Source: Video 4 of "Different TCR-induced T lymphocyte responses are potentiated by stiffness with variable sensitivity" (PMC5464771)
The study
The authors place human primary CD4+ T lymphoblasts (T cells from blood donors, activated and expanded in culture) on poly-acrylamide gels of defined stiffness (0.5, 6.4 or 100 kPa) carrying chosen proteins, and test how substrate stiffness relates to T cell behaviour and function.

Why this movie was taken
It is one of six live movies covering the three stiffnesses, with two coatings each. Here the gel is the softest, 0.5 kPa, coated with ICAM-1-Fc (ligand of the integrin LFA-1) plus anti-CD3 and anti-CD28 antibodies, which stimulate the T cell receptor complex and a co-stimulatory receptor. Single panel, transmitted light, grey, no fluorescent marker; 10x or 20x objective. Movies were recorded within the first 20–30 min of contact, one frame every 5 s. The printed clock, t(s), runs from 000 to 500; some frames of the file are duplicates. No scale bar is visible and the pixel size is not given.

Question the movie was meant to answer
How do T lymphoblasts move or stay in place on this gel when it carries the stimulating antibodies?

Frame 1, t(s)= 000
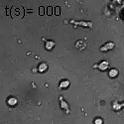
These are activated human CD4+ T cells that have just met a surface carrying two kinds of cue. ICAM-1 binds the integrin LFA-1, which couples to actin and gives a T cell the grip to crawl: on ICAM-1, lymphoblasts typically polarise into a protrusive front and a myosin-rich rear, the uropod. Anti-CD3 and anti-CD28 mimic antigen recognition. In other systems, T cell receptor signalling raises LFA-1 adhesion, and the cell often stops and spreads into a synapse-like contact. Both responses need actin and myosin to pull on anchored ligands, and a 0.5 kPa gel yields easily, so the movie asks whether the cells crawl, arrest or spread here.

At the start the population is mixed. Several cells are compact and strongly refractile, so they still stand tall and have spread little. Others carry a small knob on one side, perhaps a uropod or a bleb, and a few are drawn out, including the spindle-shaped cell with a knob at each end, which suggests polarity or attachment at the ends. One flat, granular body near the upper centre could be a spread cell or a dying one. A single frame cannot show which shapes belong to moving cells; the small particles are probably debris or cell fragments.

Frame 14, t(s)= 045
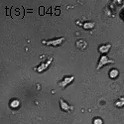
Many of the attached cells are actively reshaping, pushing out fronts faster than they move their bodies. Two compact cells on the left, each with a side knob, extend a process from the opposite side within 15–20 s and draw out to about twice their length while the knob stays almost in place. This supports a uropod-like, adherent rear over a transient bleb. Actin polymerisation probably drives the front, with LFA-1 or the antibodies holding the rear.

Other cells are contracting. The long upper cell pulls in its trailing end and becomes compact, its front advancing only slightly, as expected if myosin shortens the rear. The spindle-shaped cell shortens, then protrudes again toward its lower end, so its two-ended form was not a fixed state. Beside the round cell at right, a neighbour shifts upward and ends with two thin arms, perhaps retraction fibres or competing protrusions.

Three round cells stay round, so the response is uneven. Net displacement is about a body length or less: the soft gel permits polarisation, but sustained crawling is unproven.

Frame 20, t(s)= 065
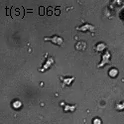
Several cells are redistributing their bodies between an advancing front and a narrow rear, the shape change that precedes or accompanies crawling. The left cell that had stretched out now has a hand-mirror form: its tapered front broadens into a rounded lobe, its body gathers behind it, and its rear becomes a thin stalk with the tip almost in place. The compact uppermost cell flattens and lengthens. Lower down, the spindle-shaped cell draws one end into a bright knob on a neck as its body shifts away, consistent with myosin contraction against a rear that is still held.

Beside the round cell at right, the two-armed neighbour retracts one arm while the other stays anchored and its body extends away, so the surviving arm now looks like a tail. The central cell instead divides its effort among three short projections and gains little ground.

Round cells remain unpolarised; the lower-left one shifts in the same general direction as nearby particles, so this is probably passive drift. Polarity is forming, but 20 s is too short to prove persistent migration.

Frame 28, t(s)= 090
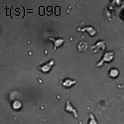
Roundness here is not a fixed state: two cells that were round at 65 s break symmetry within about 10 s. The upper one flattens into an arch and puts out finger-like projections on one side, and the one at the lower edge draws out a point. Delayed integrin or receptor engagement could explain the lower-edge cell, which had been round since the start. It does not fit the upper one, which was elongated at 0 s and had rounded up by 65 s, so for that cell roundness was a contracted phase.

Polarised cells are resolving competing protrusions. The central cell resorbs two of its three projections and keeps a single tail, as if cortical contraction beat the weaker fronts. The left hand-mirror cell pulls its stalk in while its front gains almost nothing, then sprouts a new side projection. The cell below it shifts its bulk to the opposite end and pinches the other into a bright knob, perhaps a polarity reversal. Only the lower spindle cell couples tail recovery to clear extension ahead.

Two round cells and the granular body stay unchanged. Contractility therefore works on this soft gel, but mostly yields reshaping in place.

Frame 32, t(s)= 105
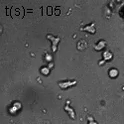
New cells are still arriving, so contact is not synchronous, and some unevenness in the response may reflect contact time. One out-of-focus body comes into focus against the lower-left round cell. Another appears between the two left cells at 105 s, round and bright, probably sedimenting from suspension; attachment is unproven.

The central cell gives the clearest polarised response: having settled on a single tail, it pushes a broad front out opposite within about 10 s while the tail tip stays nearly fixed. Actin protrusion is again outrunning rear release. The left hand-mirror cell moves mass into its new side projection, becoming three-armed instead of committing to one direction.

Contraction dominates elsewhere. The arched cell withdraws its fingers and curls up, so its spreading was reversible. The cell below the three-armed one rounds onto a thinning neck, and the tailed cell at right pinches its shortened tail into a knob. Little net travel results.

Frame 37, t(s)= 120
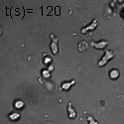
Protrusion and contraction keep alternating, now with several roles reversed. The central cell withdraws the broad front it had just built and rounds up against its thin tail, leaving a small remnant ahead; that front evidently failed to win lasting traction, perhaps because adhesions were weak or cortical tension rose. The lower spindle cell also gathers into a blunt body with a narrow tail.

Three cells re-extend instead. The tailed cell at right resorbs its neck and draws out into a fingered end, its former knob staying nearly in place, so pinching had not committed that pole to release. The arched cell pushes a process up to the granular body, and the three-armed cell merges its upper arms into one tail as its mass shifts downward, settling on one axis.

The lower-left newcomer separates from the round cell, so their overlap was not stable adhesion. Another blurred body appears beneath the left cells, probably still suspended. Contact remains asynchronous, and reshaping exceeds travel.

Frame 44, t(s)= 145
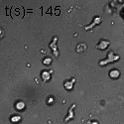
The cells keep remodelling around poles that stay put, and new fronts still rarely become travel. The central cell makes a second attempt, splitting its front into two prongs by 125 s, then shrinks it to a knob and rounds up against the same tail by 145 s. Repeated failure opposite a held pole suggests weak frontal traction or contraction that overpowers it. The formerly three-armed cell also contracts, then re-extends downward along its existing axis, so its polarity outlasts one cycle. At right, the tailed cell splits its fingered end and lengthens one branch while its old knob barely moves. The arched cell withdraws from the granular body, making that contact transient. The uppermost cell gathers into a bulb above a thin tail, with only a small shift.

The blurred body beneath the left cells sharpens while its drift slows almost to a stop, supporting sedimentation onto the gel. The earlier newcomer between those cells stays in place and becomes broader and less refractile, so early attachment is probable.

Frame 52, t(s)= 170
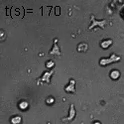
Flat spreading now appears where earlier protrusions were mostly narrow: several cells build broad or multiple fronts against a pole that stays nearly put. Within 10 s the uppermost cell pushes arms out of its bulb, and by 170 s it is a thin, four-armed star. The upper-left, formerly three-armed cell first shortens, then opens a triangular fan below its small knob. Such a fan suggests branched actin growth, perhaps aided by receptor signalling, but is not proof of a synapse.

The central cell rounds up and then makes a third attempt, widening opposite its tail. The knobbed cell beneath the newcomer sprouts several projections before elongating; some small bodies at its edge may be adjacent debris. At right, the tailed cell draws its branches together and thickens at its other end, while the arched cell compacts.

The upper newcomer slides downward with nearby particles, weakening my earlier reading of attachment. Spreading is gaining in some cells, without clear sustained travel.

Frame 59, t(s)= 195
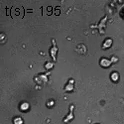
Spreading is as reversible as the narrow protrusions were, and cells now trade broad fronts for contraction within 10-15 s. The cell beneath the upper newcomer draws its projections into one axis, then by 185 s opens a thin, broad front and gathers its thicker body at the base of a narrow tail, which barely moves. This fits branched actin growth opposite a held rear. The paired particles at its leading edge separate from it by 190-195 s and lie just beyond the front, so they were probably debris.

The upper-left cell does the opposite: its fan collapses into a spindle by 185 s, with one pointed process reaching the newcomer's side, so the fan was not a lasting synapse-like contact. The star-shaped cell resorbs arms and shifts its mass along the remaining ones, keeping a thin process behind. At right, the tailed cell rounds up at the end opposite its fingers, pinching them onto a neck. The central cell's third front yields only a brief prong before it rounds up again. Polarity still cycles without sustained travel.

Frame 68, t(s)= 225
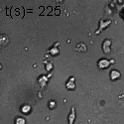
The cells keep alternating between spreading and contraction, and late responders are joining in. The arched cell goes from a compact oval to a thin, less refractile bean within about 20 s, first pushing out a faint veil at its lower edge, so it can spread again after curling up. The right-hand round cell turns triangular only at the end, probably a delayed onset of actin and cortical remodelling.

The star-shaped cell merges its lower arms into one tail and widens at the opposite end, which then forks. The cell beneath the upper newcomer extends its flat front downward until about 210 s, then pulls it in against a nearly fixed tail, as if contraction overcame weak frontal traction. The upper-left cell rounds up too, while the central cell widens into only a blunt, lobed front.

That newcomer stays put as nearby particles drift past, so attachment is again plausible. The lower spindle cell extends beyond the field; travel elsewhere remains small.

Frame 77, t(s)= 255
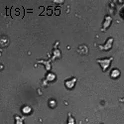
Polarity itself can reverse here: the cell beneath the upper newcomer turns its narrow tail into its main body within 30 s. It retracts its front, draws into a rod by 240-245 s as the old tail thickens, then rounds up at that end, leaving a knobbed neck where the front had been. Myosin contraction on the old front's side probably drives cytoplasm into the other pole, so a held tail is not a fixed uropod.

Both newcomers now behave as live, attached cells. The upper one lengthens a thin side arm. The lower-left one, which came into focus at about 100 s, turns angular and then cross-shaped with arms by 255 s, so this cell took roughly two and a half minutes to go from landing to branching. The upper-left cell shifts its body down from a nearly fixed tail and extends a process that meets, or comes very close to, the upper newcomer.

At right, the tailed cell spreads into a triangle, and the arched cell grows a side process. The right-hand round cell rounds up again, so its triangular shape was transient, not a lasting onset of spreading. The central cell's prong fails once more. The star-shaped cell and lower spindle recover their tails, with modest advance.

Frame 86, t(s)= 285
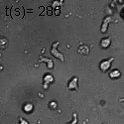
The cells keep reusing a held pole while changing what they build opposite it, and contacts with neighbours do not last. The upper-left cell withdraws its process from the newcomer by about 265 s, then by 275 s starts a new front in a different direction and stretches into a flat, bent rod. Its tail tip hardly moves, so actin growth again outruns rear release. The newcomer loses the arm facing that cell and keeps its side arm, which fits an attached cell resolving competing protrusions.

The reversal I described beneath it was less settled than it looked: the old front's knob refills into a lobed mass by 275 s, then shrinks again, as if the two poles were competing under cortical tension.

At right, the triangular cell collapses after 265 s into a round body on one tail, and the arched cell resorbs its fingers and rounds up, probably by myosin contraction. The central cell meanwhile widens with short basal prongs. The star-shaped cell fills its former tail, perhaps beginning its own reversal. Travel remains small.

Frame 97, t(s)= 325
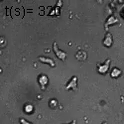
The cells again swap protrusion for contraction around held poles, and one reversal is holding while another fails. The cell beneath the newcomer drains its old front into a shrinking knob on a neck as its body shifts slightly, so the new polarity seems to be winning. The star-shaped cell does not complete the reversal I suggested: from about 295 s it branches at its upper end, and by 320 s the lower pole is a thin tail again. The newcomer moves its mass into its side arm and becomes an even rod by 315 s, so it is clearly alive and remodelling.

The upper-left cell contracts into a bulb by 300 s, then re-extends, its tail tip nearly fixed. The central cell resorbs its prongs and rebuilds two by 315 s, opposite the same knob, again suggesting weak frontal traction. At right, the tailed cell throws out short-lived jagged projections, while its round neighbour turns lobed and angular, probably from cortical contraction or blebbing. Travel remains small.

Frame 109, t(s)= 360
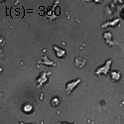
Flat, multi-armed spreading returns, and the reversal I thought was settling in the cell beneath the newcomer has not produced one dominant front. Within about 10 s its round body sends up an arm from the new pole, then adds side projections, while its lower knob persists as another point. Local actin growth is probably outcompeting the cortical contraction that had gathered the body.

The newcomer stays a rod until about 340 s, then opens a thin, ragged front opposite a knob that barely moves, its first clear spreading. The central cell merges its prongs into a broad wedge with fine processes ahead and draws its tail out thin. At right, the tailed cell elongates, then broadens, while the star-shaped cell pulls its branches into a rod. Its neighbour, the arched cell, grows a ragged lower lobe. The right-hand round cell, smooth until about 280 s, becomes ridged with fine projections by 335-345 s without leaving its place; ruffling and blebbing are both possible.

The upper-left cell contracts instead, shortening its tail. The granular body shifts steadily without reshaping or extending a front, favouring a dying, weakly attached cell. Remodelling still brings little travel.

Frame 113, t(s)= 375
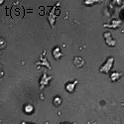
Broad spreading fails again in one cell while persisting in another, so the stimulating surface still imposes no common state. The central cell loses its wedge: its fine leading processes pull in by about 370 s, and by 375 s it is a compact bulb on a short, knobbed tail. This repeats its earlier cycles and again fits cortical contraction overpowering a weakly anchored front.

The newcomer instead branches further, with arms to one side and another rising to a nearby particle, though true contact is unresolved. Its knob swings inward after 365 s, so the pole I called nearly fixed is only temporarily held. The cell beneath stays multi-armed but narrows. The upper-left cell absorbs its remaining tail and becomes compact, losing its clear axis.

At right, the tailed cell withdraws its lower arm and gathers into a broad body slightly farther up, a modest net shift. A cell at the upper edge turns its fan into a downward-pointing spindle. The two lower round cells remain unpolarised.

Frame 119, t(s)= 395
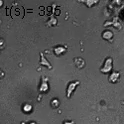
The cells are again choosing between poles, and most of the change is redistribution rather than travel. The central cell tries another front: a narrow process emerges opposite its tail by 380 s and lengthens as the bulb drains into it, leaving a bent spindle by 395 s. Its tail tip barely shifts, consistent with actin growth outpacing rear release.

The newcomer resorbs its side arms into a slim wedge. The particles at its side and upper arm tips do not follow, so neither was firmly attached. The cell beneath withdraws its upper arms and gathers at its lower pole, undoing its earlier reversal, probably as cortical contraction drives cytoplasm back.

The compact upper-left cell breaks symmetry again, pointing toward a neighbouring particle on its side away from the newcomer. The spindle near the upper edge rounds its lower end by 385 s, then flattens it into a ragged front below a thin tail. The arched cell, two-lobed at 375 s, rounds up at upper right, shedding or retracting one lobe to a small remnant. The two lower round cells remain unpolarised.

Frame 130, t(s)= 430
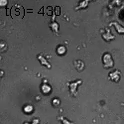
Rounding up appears here as a state that attached cells can enter and leave, so a round shape need not mean a cell that never engaged the gel. The upper-left cell abandons its earlier point and by 400 s extends a process from the opposite side, toward the particle beside the newcomer. It lengthens until about 405 s, is withdrawn, and by 425 s the cell is a smooth sphere, the likely outcome when cortical tension overcomes a weakly held front. At upper right, the arched cell that had rounded up does the reverse, spreading into several arms by 425-430 s.

The central cell repeats its cycle: its body shortens, splits into two prongs by 415 s, then flattens into a thin, ragged front, while its knobbed tail barely moves. The cell beneath the newcomer completes its contraction, leaving only a knob above a rounded body. The newcomer draws its wedge into a rod with a knob at each end, without a clear front.

The spindle near the upper edge advances modestly, body following a pointed front with its tail trailing. The two lower round cells remain unpolarised.

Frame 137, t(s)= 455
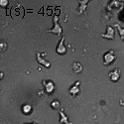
The rounded upper-left cell repolarises quickly, confirming that rounding is a phase attached cells can leave. A point appears on the sphere by 440 s and lengthens into a long taper by 455 s, while the opposite side barely moves. The new axis points toward the cell near the upper edge, not along the earlier process, so contraction may have erased the old polarity before actin growth began elsewhere.

The central cell takes the opposite course: its ragged front and prongs pull in by 440-445 s, leaving a compact body on the same knobbed tail, again as if contraction beat a weakly held front. The cell beneath the newcomer shifts sideways slightly as its knob fades, and the newcomer bends while its lower end thickens.

Near the upper edge, the spindle trades its point for a flat front with a side process. At upper right, arms consolidate into a body on one flat arm, while the tailed cell below rounds up with small projections. The two lower round cells remain unpolarised, and travel stays small.

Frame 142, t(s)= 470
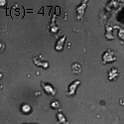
The cells enter another round of re-extension, in which poles that looked spent still set the axis. The cell beneath the newcomer, round with only a faint knob at 455 s, draws into a spindle by 465 s. Its thin tail runs to the old knob's position and its new point forms opposite, so that pole was probably still held and contraction had not erased its polarity. The central cell likewise pushes its body out opposite its nearly fixed knob, another front attempt along the old axis.

The upper-left cell now fills its taper: its rounded rear draws in as the tip advances slightly, so protrusion is bringing the body along, modestly. The newcomer gathers into a bulb at one end, leaving the other ragged.

Contraction wins above, where the flat-fronted cell loses its side process and becomes a bright bulb on a thin tail by 470 s. At right, the tailed cell spreads jagged arms, while its once-round neighbour stays ridged and in place, its surface probably still being remodelled. The two lower round cells remain unpolarised.

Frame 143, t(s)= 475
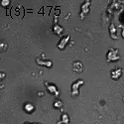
The cells keep reshaping around held poles, and none gains clear ground in these 5 s: nearly all cells and particles jump sideways together while the dark spot presumably in the optics stays put, so this shared shift is sample or stage motion, not migration.

Relative to that shift, the cell beneath the newcomer turns its new lower point into a bright knob on a short neck, while its opposite tail tip barely moves. Contraction or cytoplasm pushed into a stalled front could both produce this. The central cell withdraws the thin process from its lower end, which becomes blunt, while its upper knob holds; this attempt also yields no lasting front so far.

The upper-left cell spreads its mass evenly into a rod, continuing to fill its taper. The newcomer straightens its ragged end, and the bulb above loses its smooth outline, perhaps starting to protrude again. The lower-left round cell looks faintly angular, too slight to call polarisation.

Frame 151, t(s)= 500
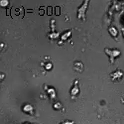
The cells end the recording still cycling between protrusion and contraction rather than settling into steady crawling or lasting spreading. The bulb-shaped cell near the upper edge flattens its lower end after 490 s into a front lying across its beaded tail, while the uppermost cell opens a flat, ragged fan, both consistent with renewed actin growth. The upper-left cell drains its body toward its tapered end and leaves a knob on a neck, so the rear still lags behind a modest advance.

Contraction wins in the newcomer, which rounds up by 485 s and shortens its ragged end to a knob. At upper right, the arched cell collapses from its flat arms into a small, bright body by 480-485 s, then relaxes to an oval. The central cell also rounds up, but its upper knob swings inward, so that pole is less fixed than I described. The cell beneath the newcomer refills its lower knob into a hook, favouring a stalled front over retraction.

The lower-left round cell shows a small lasting bump, perhaps a late protrusion or bleb. The tailed cell becomes three-armed. Contractility and polarity work on this soft gel, yet the shape-changing cells followed from the start have mostly moved only about one and a half to three round-cell diameters in 500 s, little more than some round or inert bodies drift.

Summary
The activated CD4+ T cells cycle between actin-driven protrusion and cortical contraction, probably myosin-driven, while LFA-1 or receptor-antibody bonds presumably hold one pole. At 0 s the population is mixed: round, knobbed and elongated cells. By 45–65 s several polarise, and by 90 s some round cells break symmetry. New cells arrive from about 95–105 s, so contact is asynchronous; one of them is round on landing and cross-shaped by 255 s. Flat or multi-armed spreading appears by 170 s and again around 360 s, but broad fronts usually collapse within tens of seconds. The central cell builds and loses fronts throughout, mostly opposite the same knobbed tail. Others reverse polarity (225–255 s) or round up and repolarise (upper-left cell, 425–455 s; arched cell, 395–430 s).

Over 500 s the central, tailed and arched cells end about 1.5–2 round-cell diameters from where they began, the upper-left cell about 2, and the cell beneath the newcomer about 3. The star-shaped cell moves about 3 by 250 s, the lower spindle at least 2 by 290 s as it leaves the field, and the cell entering at the upper edge about 4 between 255 and 500 s. The granular body and the lower-left round cell, which show no crawling, still drift about 2–2.5 and 2, so displacements of this size are not proof of crawling.

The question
Partly answered. Most cells neither arrest as stably spread cells nor crawl steadily; they reshape repeatedly and end within about three diameters of their start. The central cell shows this best: at 120, 255, 395 and 500 s it has different shapes but has moved only about one diameter. A minority travel more convincingly: the star-shaped cell (0 to 250 s) moves in a direction the granular body does not share, and the upper-edge cell outpaces that body's drift in the same direction. The cell beneath the newcomer moves the way the granular body drifts, so part of its travel may be passive. The right-hand round cell stays put throughout.

The study's companion movies give a contrast. On the same soft gel with ICAM-1 alone, several cells keep one broad front and one uropod and cross the field, one covering about four diameters in under 200 s, while round cells beside them stay. On the 100 kPa gel with the antibodies, two polarised cells move more than five diameters in about 280 and 480 s. Reduced persistence here therefore fits an effect of the antibodies combined with a soft gel. This is one field per condition with few cells, and movies 1 and 4 differ in magnification, so it remains suggestive. In other settings, antigen recognition makes a T cell stop, lose polarity and form a synapse [PMC5943560]; this movie shows restless partial arrest, not a stable synapse. Passive drift, the shared jump at 475 s and the missing scale also limit the reading.

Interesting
1. The central cell repeats front growth and collapse around one pole. Its length peaks about every 30–50 s after 295 s; between about 125 and 295 s it makes only short prongs and blunt fronts. This could be an excitable actin–myosin cycle, or fronts failing for lack of traction on a yielding gel. In other T cells, raised RhoA/ROCK activity turns persistent crawling into blebbing with frequent turning, and ROCK inhibition restores polarity [PMC2808253]. The cycling is clear; its cause is a guess. Test: image F-actin and myosin with traction force microscopy, inhibit myosin or ROCK, and vary ligand density.

2. Contraction may erase polarity in one cell but not another. The upper-left cell rounds up by 425 s and repolarises along a new axis, whereas the cell beneath the newcomer re-extends at 455–465 s along its old one. A persisting adhesion could preserve the axis. Moderately sure, from two cells. Test: label uropod markers and active LFA-1, then release adhesions locally.

3. The right-hand round cell is lobed by 285 s, carries ridges and fine projections by 335–345 s and keeps them to 500 s without travelling. This could be late receptor-driven ruffling, blebbing or early death; low confidence. Test: calcium, F-actin and annexin V imaging, with contact time recorded per cell.

